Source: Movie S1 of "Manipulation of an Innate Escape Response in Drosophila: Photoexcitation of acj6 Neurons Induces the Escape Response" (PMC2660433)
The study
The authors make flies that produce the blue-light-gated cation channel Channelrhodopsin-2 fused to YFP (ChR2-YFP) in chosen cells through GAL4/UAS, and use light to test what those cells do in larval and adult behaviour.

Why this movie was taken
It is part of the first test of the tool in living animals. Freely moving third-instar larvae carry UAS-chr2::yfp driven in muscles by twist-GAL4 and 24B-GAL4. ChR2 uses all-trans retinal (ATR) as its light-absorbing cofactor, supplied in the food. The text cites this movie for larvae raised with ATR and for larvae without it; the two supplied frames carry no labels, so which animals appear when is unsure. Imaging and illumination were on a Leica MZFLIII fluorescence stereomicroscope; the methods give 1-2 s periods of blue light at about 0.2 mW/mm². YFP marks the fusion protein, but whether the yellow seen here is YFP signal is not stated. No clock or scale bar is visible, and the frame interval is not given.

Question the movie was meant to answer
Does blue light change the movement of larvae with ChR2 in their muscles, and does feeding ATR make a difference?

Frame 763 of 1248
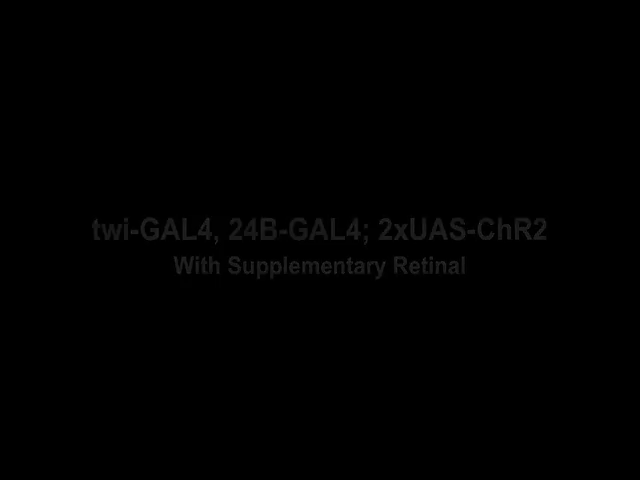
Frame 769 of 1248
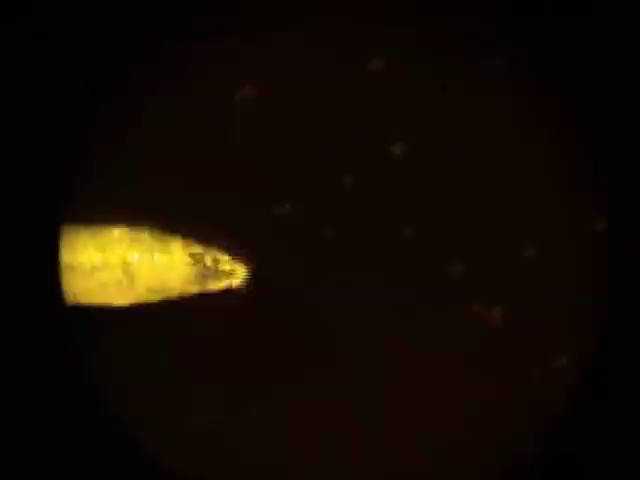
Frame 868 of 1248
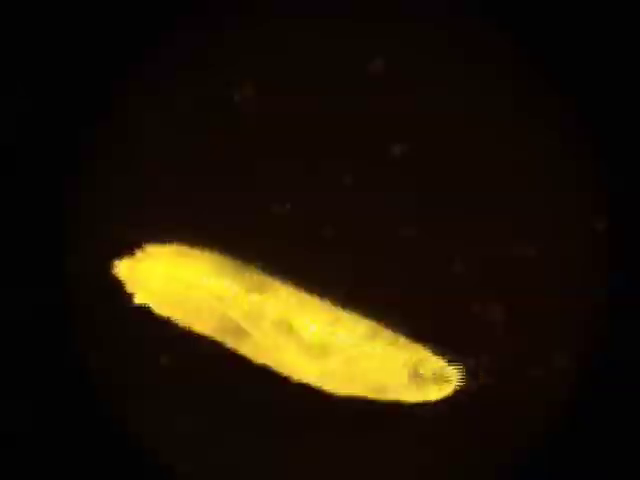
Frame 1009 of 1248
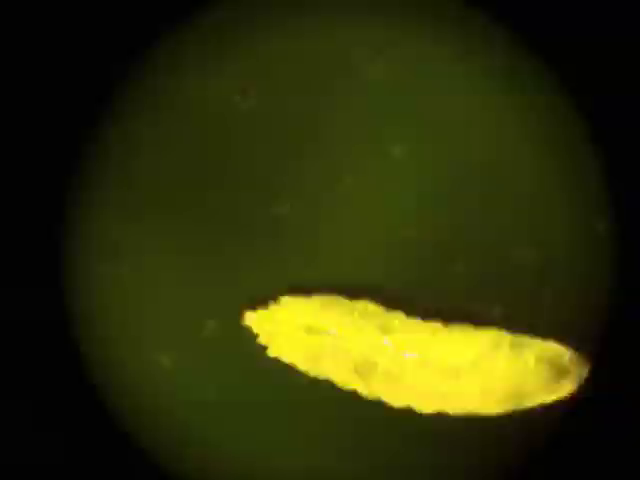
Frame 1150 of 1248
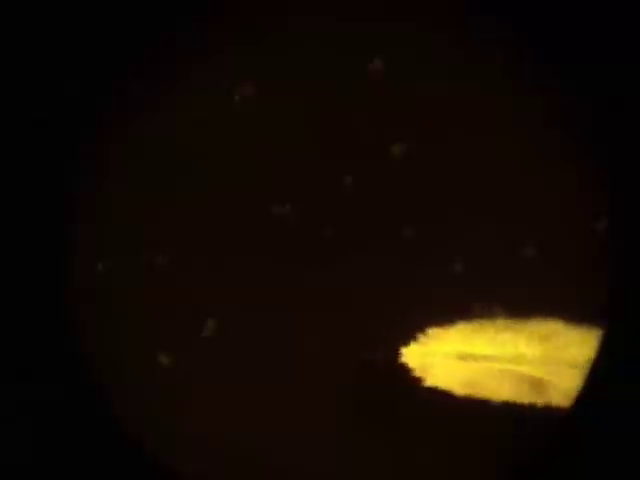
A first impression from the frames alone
Light holds the retinal-fed larva in place with both flanks scalloped together. Seen: the tail holds essentially the same place from 896 to 928 and again from 1009 to 1055, longer than a stride, while both flanks show a row of small bulges that are far weaker in the dark frames before (864-868). The unfed larva keeps stepping through its own lit periods (323-355, 419-481) without this outline. Established: ChR2 needs all-trans retinal, and longitudinal body-wall muscles insert near segment borders. Inference: many fibres shorten at once, and the cuticle buckles between attachments. The arrest alone could be a light-evoked pause, but simultaneous scalloping of both flanks is harder to explain without direct muscle activation. It is the result the experiment was designed to look for, so it is not surprising, and there is one larva per diet.

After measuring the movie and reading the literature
Light freezes retinal-fed larva with scalloped body outline
In both of two blue-light pulses, one retinal-fed larva with a light-gated channel in its muscles stopped crawling and took on a row of bulges along its sides, while one unfed larva kept crawling with a smooth outline; the paper already reports the arrest as paralysis.

Two tests that would settle the cause are missing and cannot be run here: light on retinal-fed larvae without channelrhodopsin, and muscle channelrhodopsin with motor output blocked. The movie has one larva per diet, so claims below are about those two animals.

Channelrhodopsin-2 needs retinal to respond to light (established). Title cards show that the unfed larva comes first and the fed one second (supplied sheet). The first reader's observation holds. In 2 of 2 pulses the fed larva's tail stays within 6 pixels over any 36-frame window, while in its own dark frames it moves 41-83, and the unfed larva under light moves 36-66. Ordinary pauses between steps are shorter. Pulse 2 arrives as a step ends, so pulse 1 is the cleaner test.

Scalloping is real. On the lower flank, outline roughness in 27 of 27 lit frames exceeds every dark frame of the same larva and every lit frame of the unfed one. It survives matching for body length (1.00 against about 0.39 pixel) and three thresholds, and the bulges keep fixed positions within each pulse (correlation about 0.95). The upper flank is less clean: every lit frame is rougher than before the pulse, but none exceeds the roughest frame after light-off, when the larva is bent with a fold on that side. Lower-flank bulges recur every 32-33 pixels, near one per segment by extrapolation; the upper flank is finer and irregular.

The larva is not crushed. Its held length, about 336 pixels, matches its shortest dark crawling phase, about 340; it is locked and widened.

Simultaneous contraction is the best reading. That light acts on muscle directly is not shown by the outline: with channelrhodopsin in motor neurons, one larva in Movie S2 also contracts, with scalloping raised on one of two flanks and some present in the dark, and Fig 2B shows a similar bulging posture. The case for muscle rests on the drivers and on currents and depolarization recorded in muscle 6. Known light-evoked pausing comes with head swinging and turning (PMC2711092), unlike this held posture.

The paper states the main result: fed larvae are paralyzed while lit and unfed larvae are not. Later motor-neuron work reports whole-body contraction through the pulse, absent without retinal (PMC4971487). What remains is a measured outline in one animal. This is a clean, expected result already in the source paper, and it scores low.

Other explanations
1. Light-evoked pause. For: light raises pausing in larvae (PMC2711092, opened). Against: that paper describes pausing with head swinging and turning, weak in wandering larvae; here the unfed larva steps in 2 of 2 pulses, and the fed larva scallops and widens. About 2%. A retinal-diet effect on light sensitivity is not excluded without a fed, ChR2-free larva.
2. Contraction driven through motor neurons or reflexes. For: a D42 larva takes a similar posture; driver leak was not tested here. Against: drivers described as muscle-specific; light currents recorded in muscle. About 7%.
3. Imaging artefact from saturation, blooming or compression. For: the lit body saturates and compression blocks are visible. Against: 3 of 3 thresholds agree; unfed lit frames processed the same way are smooth; lower flank still 0.87 at frame 931, when background light had fallen to 12. About 1%.
4. Difference between two individuals. The fed larva's outline is smooth just before pulse 1, so light is involved, but this movie alone cannot assign the contrast to diet.

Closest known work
Nearest: PMC2660433 (the source, opened): same movie, ATR-dependent paralysis with muscle depolarization. Left as new: only the measured scalloped outline in one larva.
PMC4971487 (opened): OK371-GAL4 ChR2(H134R) larvae contract along the body to 0.78 of head-tail length throughout a blue pulse, and not without ATR. Same reversible contraction and diet control; differs in motor-neuron expression, confined larva, and no bulge measure in the passages read.
PMC13183466 (opened): free larvae, motor-neuron ChR2, contraction tracked by outline perimeter; differs in driver and readout.
PMC6789470 (opened): 24B-GAL4 with GtACR or eNpHR, heart rate and muscle potential; shares a driver only.
PMC2711092 (opened): light-induced pausing with head swinging; basis for rival 1.

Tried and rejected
Edge threshold: 3 of 3 gave the same contrast. Short-body effect: rejected for the lower flank by length matching. Natural pause: no dark window of 36 frames held the tail within 6 px (0 of 44 fed, 0 of 24 unfed late; one unfed 33-frame window moved 33 px).
Against my reading: the upper flank never exceeds the roughest dark frame (0 of 27). Scalloping is not specific to muscle ChR2 or to light: in Movie S2 the right flank rises from 0.38-0.59 to 0.78-1.00, but the left is 0.64-1.07 in the dark and 0.81-0.98 lit (frames 257-329). S2 also stays short after light-off (275 px lit, about 268 at frames 341-385), unlike the quick recovery in S1.
Discarded: S2 frames 245-253, where the bright background broke the mask. Unfed pulse 2 has the head leaving the frame, so its length is unusable and its scalloping covers a partial body. Five searches found no muscle-driver larval outline study; this is a limited search.

